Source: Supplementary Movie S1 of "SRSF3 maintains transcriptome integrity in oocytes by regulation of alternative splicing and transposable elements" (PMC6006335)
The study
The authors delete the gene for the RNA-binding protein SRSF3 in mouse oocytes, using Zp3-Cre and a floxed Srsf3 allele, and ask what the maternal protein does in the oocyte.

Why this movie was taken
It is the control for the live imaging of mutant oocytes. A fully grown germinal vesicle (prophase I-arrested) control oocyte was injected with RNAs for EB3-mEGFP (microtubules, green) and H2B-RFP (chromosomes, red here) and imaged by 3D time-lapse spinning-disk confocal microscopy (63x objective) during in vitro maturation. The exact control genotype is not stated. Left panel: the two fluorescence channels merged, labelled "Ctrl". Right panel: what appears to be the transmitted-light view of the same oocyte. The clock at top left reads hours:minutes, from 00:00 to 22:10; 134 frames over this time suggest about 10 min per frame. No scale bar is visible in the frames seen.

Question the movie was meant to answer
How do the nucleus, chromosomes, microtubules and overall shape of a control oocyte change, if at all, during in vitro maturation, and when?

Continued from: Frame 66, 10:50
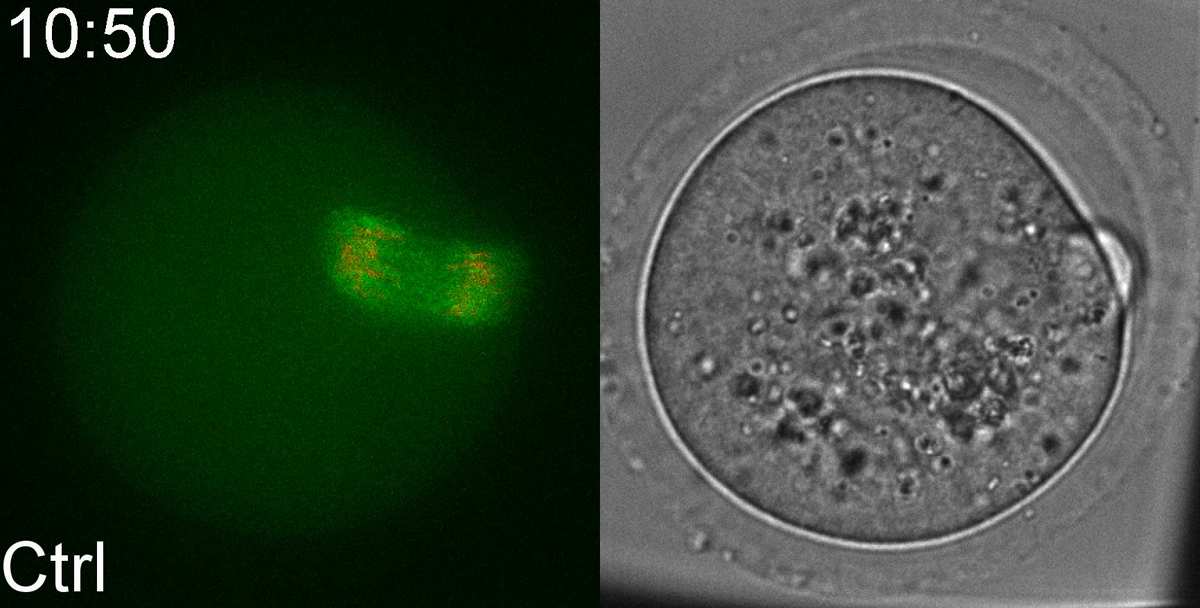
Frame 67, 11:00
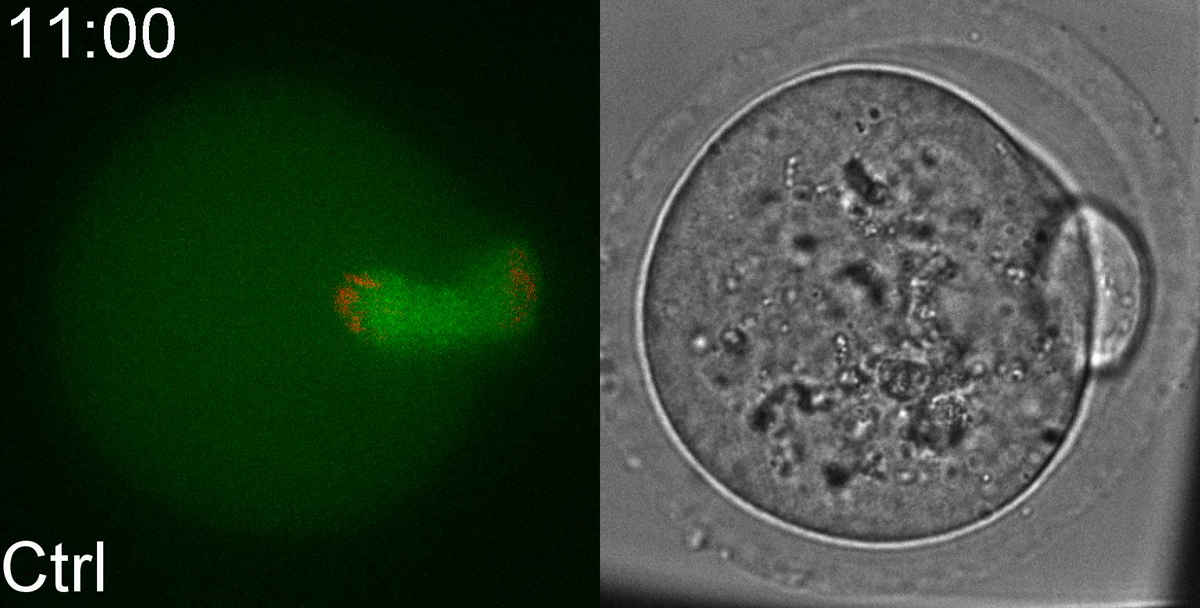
The oocyte is in late anaphase I and is pushing one set of homologs out into a forming polar body. The two H2B-RFP groups move about half as far apart again in 10 minutes, the outer one travelling outward into the bulge, while the whole spindle does not visibly lengthen. The microtubule caps that lay beyond them at 10:50 are largely gone, so chromosomes moving to the poles (anaphase A), perhaps with shrinkage of the pole regions, probably account for most of this separation. EB3-mEGFP now concentrates between the sets, consistent with a central spindle that would help place the cleavage furrow.

The small bulge swells to roughly a third of the egg's diameter across its base and takes in the outer chromosome set. The inner end swings round, bringing the spindle almost perpendicular to the surface, though bent near the bulge. Actomyosin contraction probably drives the protrusion, and cortical anchoring of the outer end could steer the turn. Microtubules still cross the base without a clear waist, so cytokinesis is incomplete.

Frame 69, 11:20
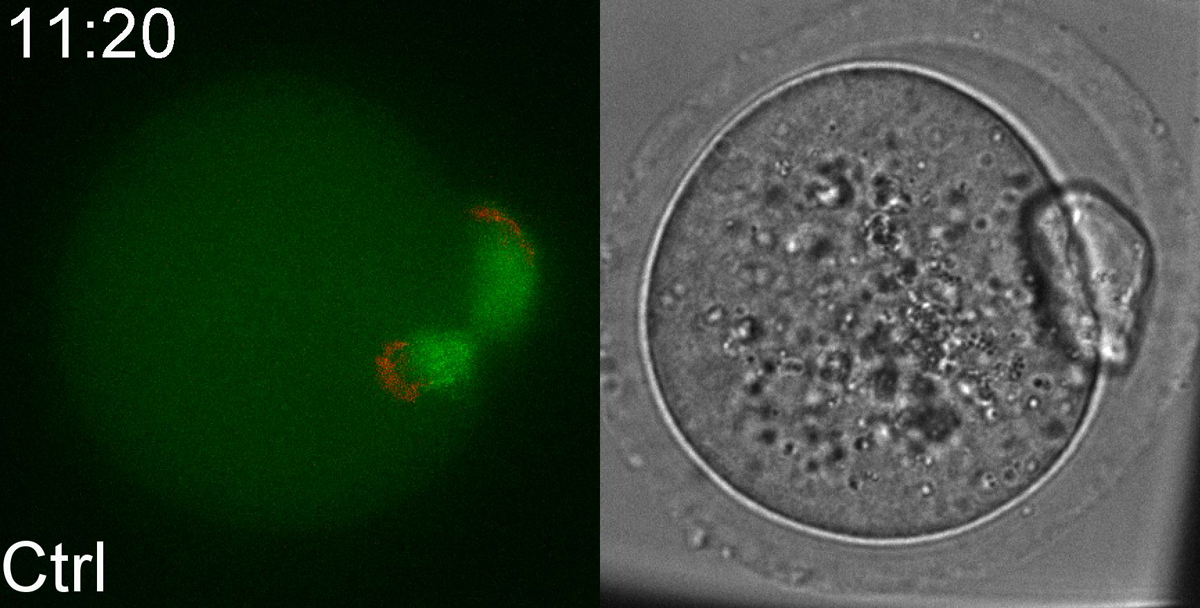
The oocyte is in telophase I, with a furrow pinching the central spindle between egg and polar body. EB3-mEGFP narrows to a waist by 11:10; by 11:20 two bright masses meet only at a thin junction, suggesting that an actomyosin ring, probably guided by central spindle signals such as RhoA activation, is squeezing the microtubules together. Residual continuity is hard to judge here, so abscission cannot be claimed.

The homolog sets gain little straight-line distance, so most chromosome movement seems finished, though the spindle's path lengthens somewhat as it bends sharply at the waist. The outer set swings round and flattens into a thin arc beneath the polar body membrane, while the inner set forms a crescent nearer the egg cortex. The waist lies toward one side of the polar body's base, so uneven furrow ingression, or the zona forcing the growing body to lie against the egg, could explain the bend. H2B-RFP remains compact, with no nuclei re-forming.

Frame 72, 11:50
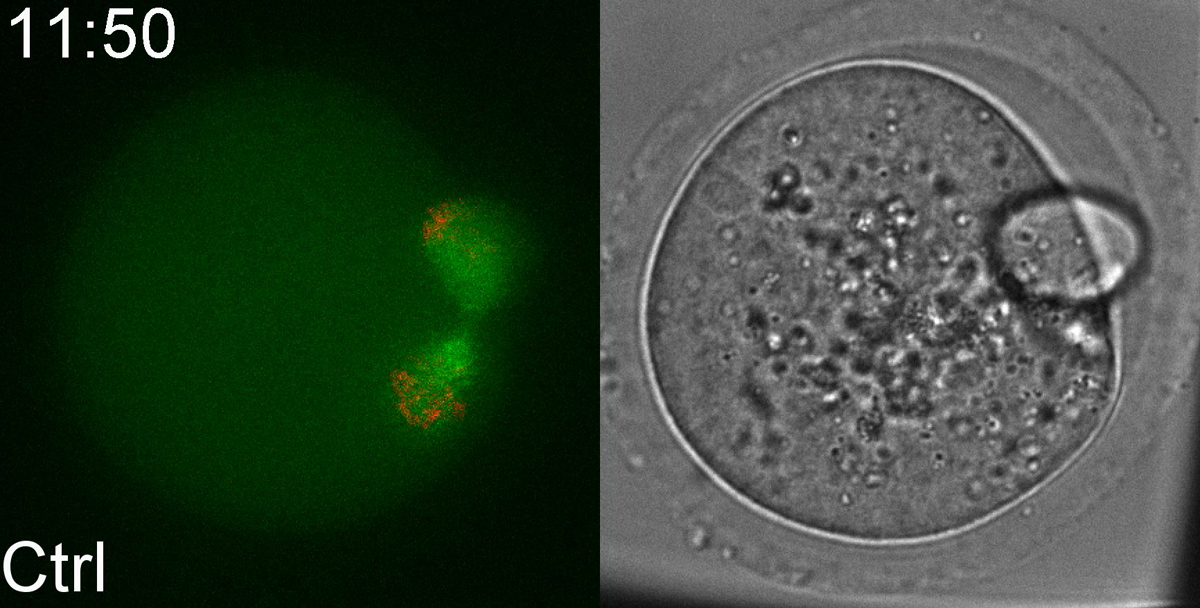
The oocyte is in late telophase I, completing polar body formation while its two homolog sets stay condensed. By 11:50 the polar body has rounded from an irregular, flattened lobe into a smooth oval overlapping the egg, probably as its cortex regains even tension. EB3-mEGFP forms two cones that meet only at a fine tip, consistent with central spindle microtubules being bundled into a midbody; the link looks fainter, but abscission still cannot be claimed.

Both half-spindles swing about 30° the same way around this nearly fixed junction, keeping their bend and chromosome spacing. The remnant therefore turns roughly as a unit, probably as the polar body settles against the egg. This brings the egg's set nearer the cortex, beside a newly formed shoulder. That set loosens into a broader patch without forming a nucleus, as expected if rising CDK1 activity carries it directly into meiosis II. No new spindle is evident yet.

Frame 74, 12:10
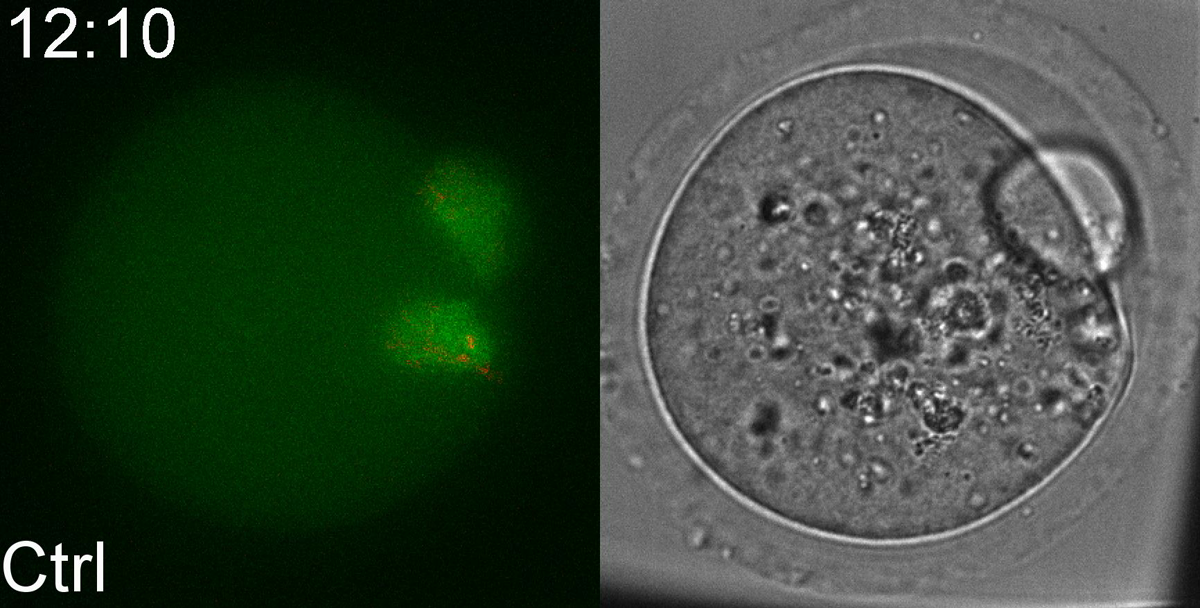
The egg is dismantling its meiosis I central spindle and probably starting to build the meiosis II spindle, with no sign of an interphase nucleus. At 12:00 its EB3-mEGFP still tapers toward the junction with the polar body; by 12:10 that tip has gone, leaving a broad, blunt mass that reaches close to the cortex. The link has thus weakened further, though a midbody too thin or out of focus to see could persist, so abscission remains unproven.

The egg's chromosomes move toward the polar body and cortex, spreading from a patch into an uneven strip along the far side of the microtubule mass. High CDK1 activity and chromatin-driven nucleation could be reorganizing microtubules around them, but rotation could also flatten the patch into a strip. No bipolar spindle or metaphase II plate is clear.

In the polar body, EB3-mEGFP fades and H2B-RFP becomes sparse, from microtubule loss, chromatin loosening or a focus change. Its contour flattens on the egg-facing side as it settles.

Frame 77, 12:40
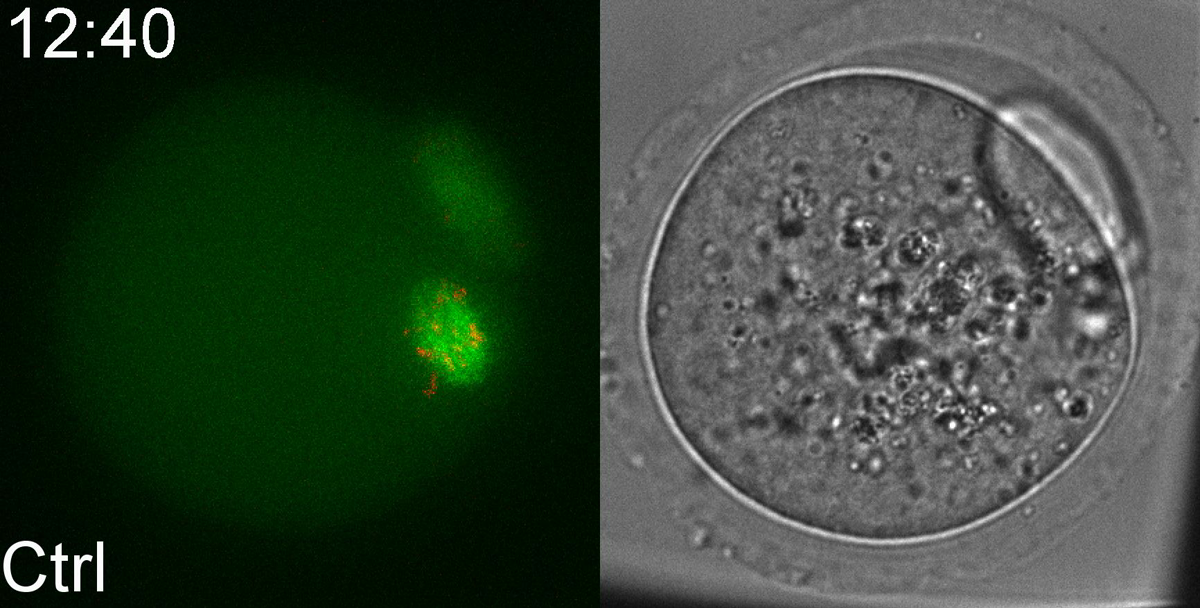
The egg has entered prometaphase II, rebuilding microtubules around its chromosomes without an interphase nucleus. Its EB3-mEGFP mass is still modest and elongated at 12:20, then brightens clearly by 12:30 and becomes a compact, rounded body by 12:40. This supports the earlier guess that chromatin-driven nucleation and organizing centres are assembling a new array, probably as CDK1 activity recovers, although compaction would also concentrate signal. The H2B-RFP strip breaks up into many small bodies, presumably sister-chromatid pairs, scattered across the mass with a straggler at its edge. Clear poles and a plate are absent. The array stays beside the cortex, so meiosis II begins already positioned for another asymmetric division.

The polar body instead loses its concentrated EB3-mEGFP and shows only traces of H2B-RFP, suggesting that its microtubules are disassembling without replacement. This contrast suggests the two compartments are now functionally separate, though abscission is not shown. The polar body flattens farther along the egg, whose shoulder smooths as its cortex probably relaxes.

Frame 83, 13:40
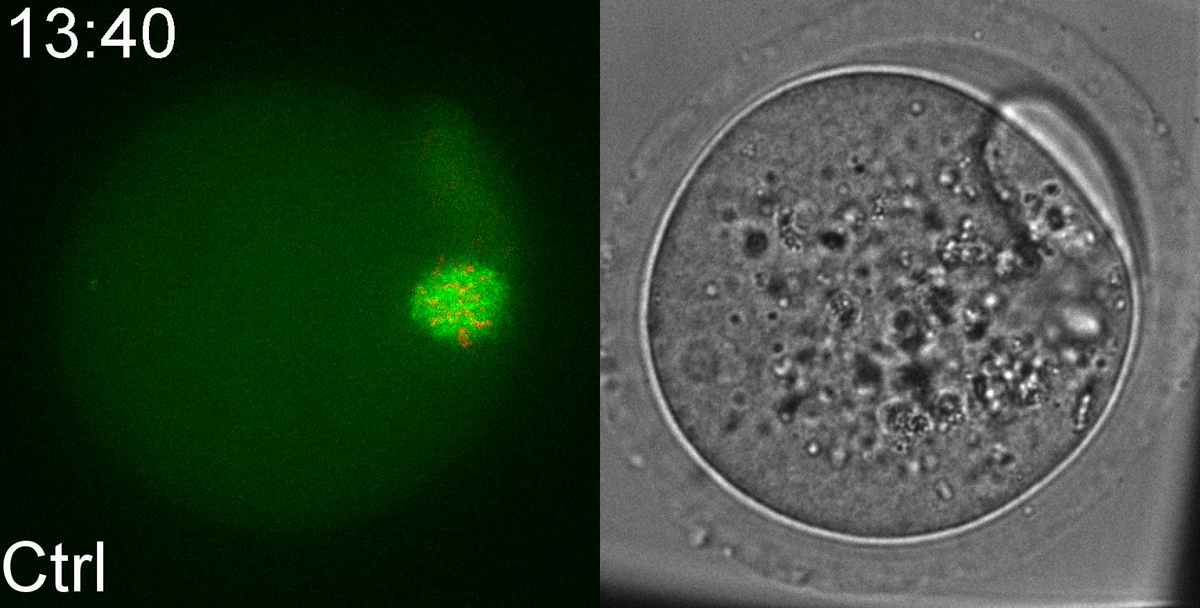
The egg remains in prometaphase II, reshaping its new microtubule array into what may be an early bipolar spindle. The straggler seen at 12:40 has joined the main group by 12:50, so all the resolved chromosomes now lie on or at the edge of the array, probably captured by its microtubules. The EB3-mEGFP mass stays oval and roughly parallel to the cortex until about 13:00, is nearly round at 13:20, then widens at right angles by 13:30 to 13:40. Its ends now hold few chromosomes, suggesting that motors are sorting microtubules toward two poles. A spindle turning through an end-on view could produce the same sequence.

Many H2B-RFP bodies lie toward the middle, but others remain at the flanks and no plate exists. The array shifts slightly toward the polar body while staying subcortical. The polar body keeps only diffuse EB3-mEGFP and sparse H2B-RFP, with no replacement spindle, and flattens a little more against the egg.

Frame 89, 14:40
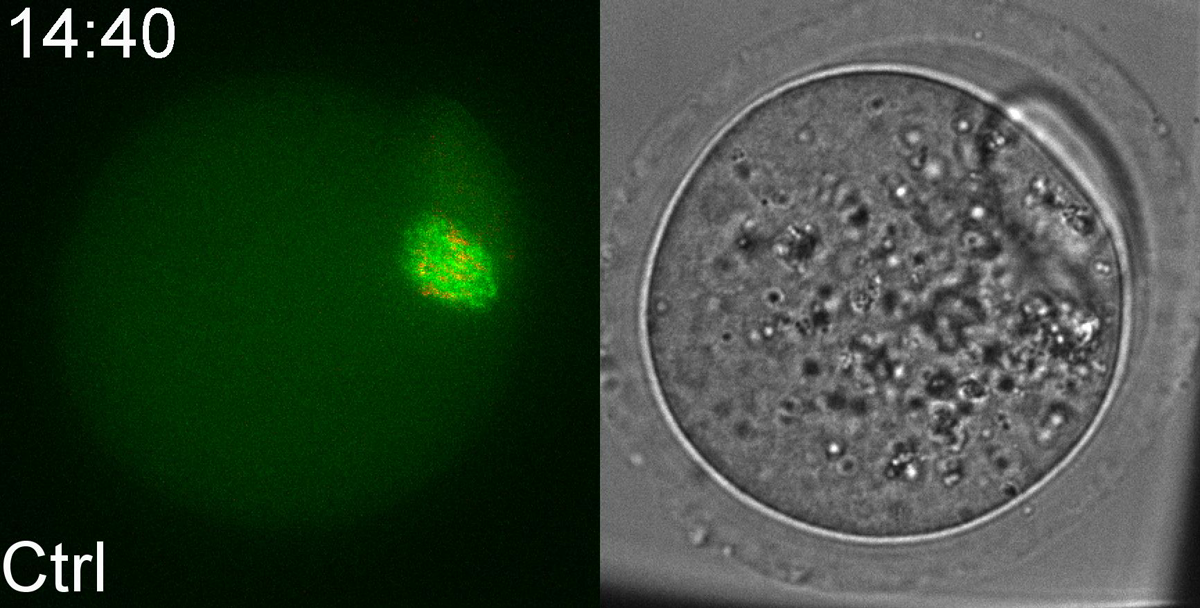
The egg remains in prometaphase II, but its spindle is now gaining two recognizable ends. The broad shape at 13:40 did not persist, so it was a passing configuration or viewing angle rather than secure evidence of bipolarity. The EB3-mEGFP mass is nearly round again from 13:50 to 14:10, with chromosomes scattered over it and several projecting from its edges. It then elongates, and by 14:30 the end farther from the polar body is largely chromosome-free. By 14:40 the opposite end is clearing too, leaving H2B-RFP in a loose, uneven belt across the long axis. Motors are probably sorting microtubules into two poles and bringing sister-chromatid pairs inward, though untilting could sharpen both features. No metaphase II plate exists.

The spindle shifts toward the polar body by under a tenth of the egg's diameter. Its long axis now lies roughly parallel to the nearby surface, as expected for a metaphase II spindle. The polar body keeps only faint, diffuse EB3-mEGFP and builds no spindle.

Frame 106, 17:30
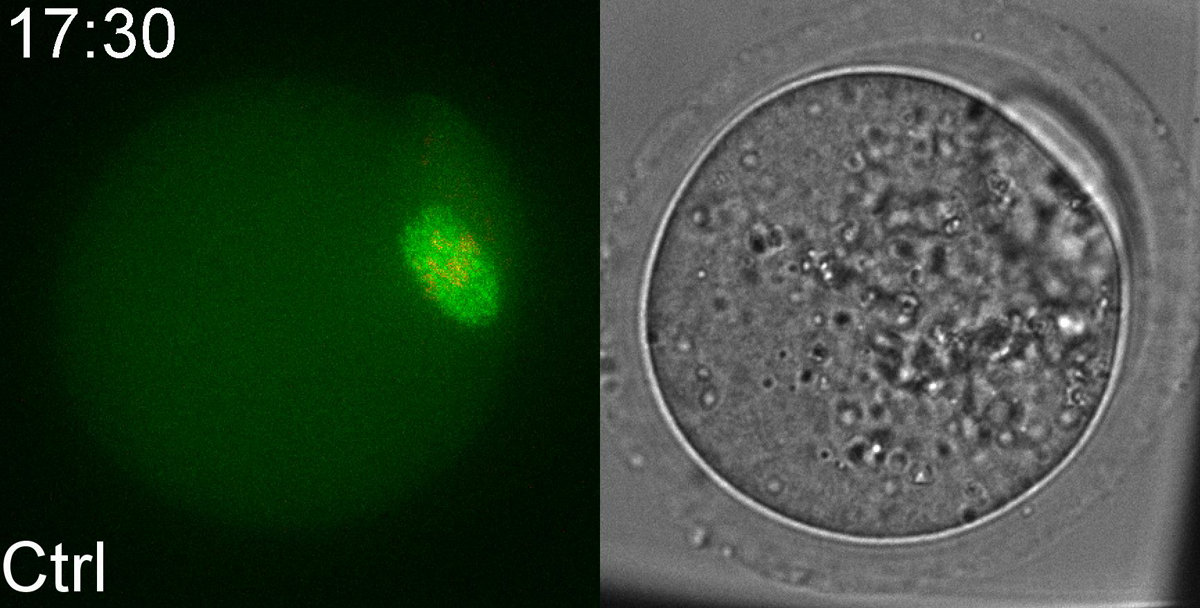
The egg has consolidated a bipolar meiosis II spindle and is approaching metaphase II, about 6.5 hours after anaphase I began. The EB3-mEGFP array lengthens by about a fifth into a smooth-sided oval by about 15:40 and then holds that form, making the bipolarity suggested at 14:40 much more secure. Sliding and focusing motors have probably stabilized its two poles.

The chromosomes lag behind the spindle. H2B-RFP bodies stay spread along it through about 17:00, become more central by 17:20 and form a broad, ragged middle group with both ends largely free by 17:30. Sister-chromatid pairs are probably still balancing their attachments, though tilt could broaden the group; a tight plate is not established.

The spindle stays beside the cortex while granule clusters merge and regroup around it. Around 16:20 it swings by some 25° and returns within about 20 minutes, without moving away from the surface, so it seems held there against cytoplasmic stirring but still able to pivot. In other mouse eggs, Arp2/3-driven streaming maintains this position (PMC8448345). The polar body still has only sparse H2B-RFP and no spindle, and no chromatid separation is visible in the egg.

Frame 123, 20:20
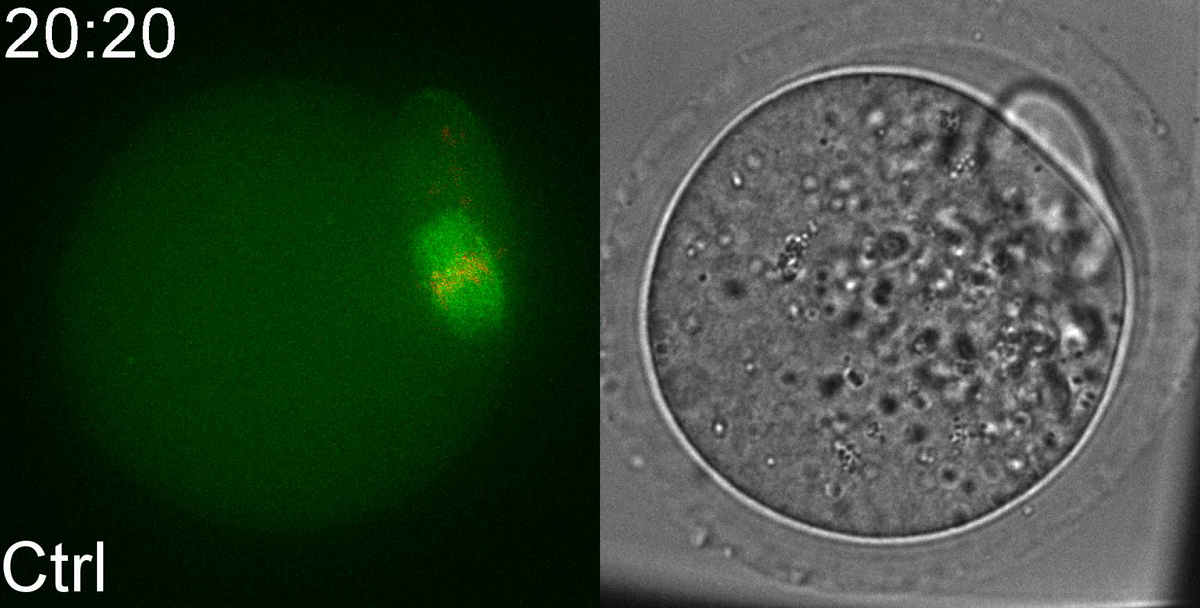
The egg has formed a recognizable metaphase II plate and is holding it, with sister chromatids still together. Chromosomes begin closing into a transverse band by 18:30. At 19:00 they briefly form a ragged, crossed pattern, but from 19:20 the H2B-RFP band stays across the spindle's middle, leaving both EB3-mEGFP ends free. Most sister-chromatid pairs have probably achieved balanced attachment, though a few bodies at the edges keep the plate uneven. With no anaphase, this fits the metaphase II arrest of mouse eggs, in which Emi2 restrains the APC/C until fertilization; a slow approach to metaphase is not excluded.

The spindle swings by roughly 10–20° and, after reaching its greatest length around 19:20, looks about a tenth shorter and blunter by 20:20, from remodelling or tilt, while staying beside the cortex as granules regroup. The polar body rises from a flattened cap into a dome by 19:20, perhaps through renewed cortical tension, swelling or shifting against the egg. Its sparse H2B-RFP becomes somewhat clearer, but it builds no spindle.

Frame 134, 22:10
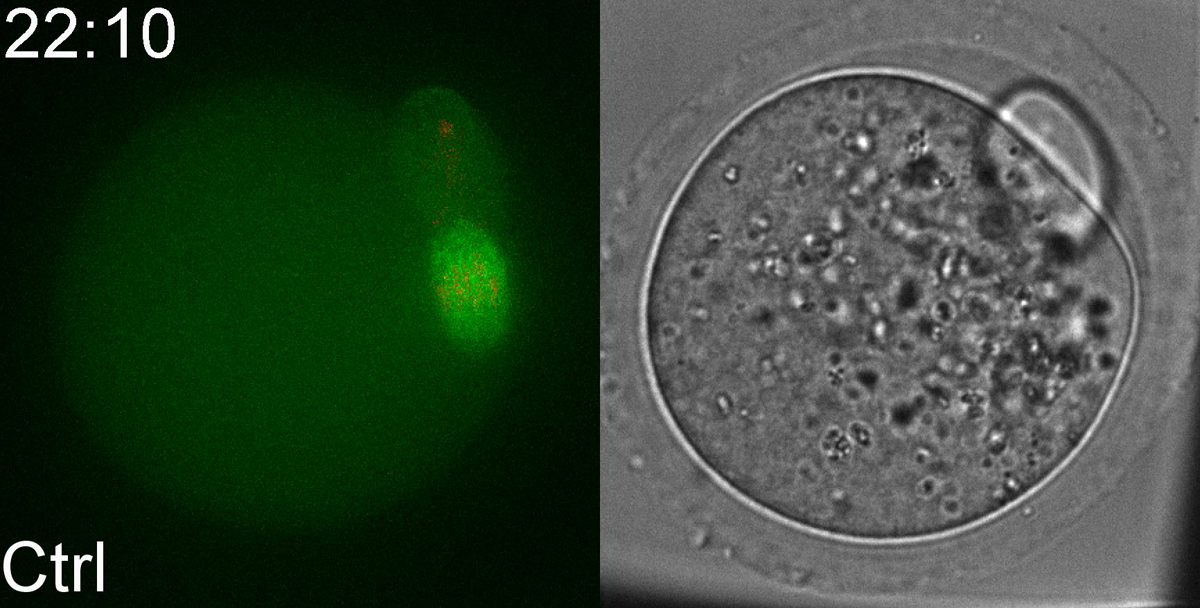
The egg remains at metaphase II with its sister chromatids unseparated, now nearly three hours after the plate stabilized at 19:20. This strengthens the case for metaphase II arrest, probably maintained by Emi2 restraining the APC/C and so preserving cyclin B1 and securin. The H2B-RFP band loosens into more distinct bodies by 22:10 but does not split into two groups, and both EB3-mEGFP ends stay largely free. Small chromosome oscillations or spindle tilt could explain the loosening.

The spindle stays subcortical as granules keep regrouping, fitting active anchoring. The egg surface over it bulges slightly and the polar body's edge becomes more sharply notched, perhaps from local cortical remodelling or the polar body shifting. Within the polar body, a small H2B-RFP spot sharpens without a spindle; chromatin compaction or focus could explain it.

This control thus completes meiosis I and holds a metaphase II configuration, with envelope breakdown near 00:30 and anaphase I by 10:50. Fertilization competence is untested.

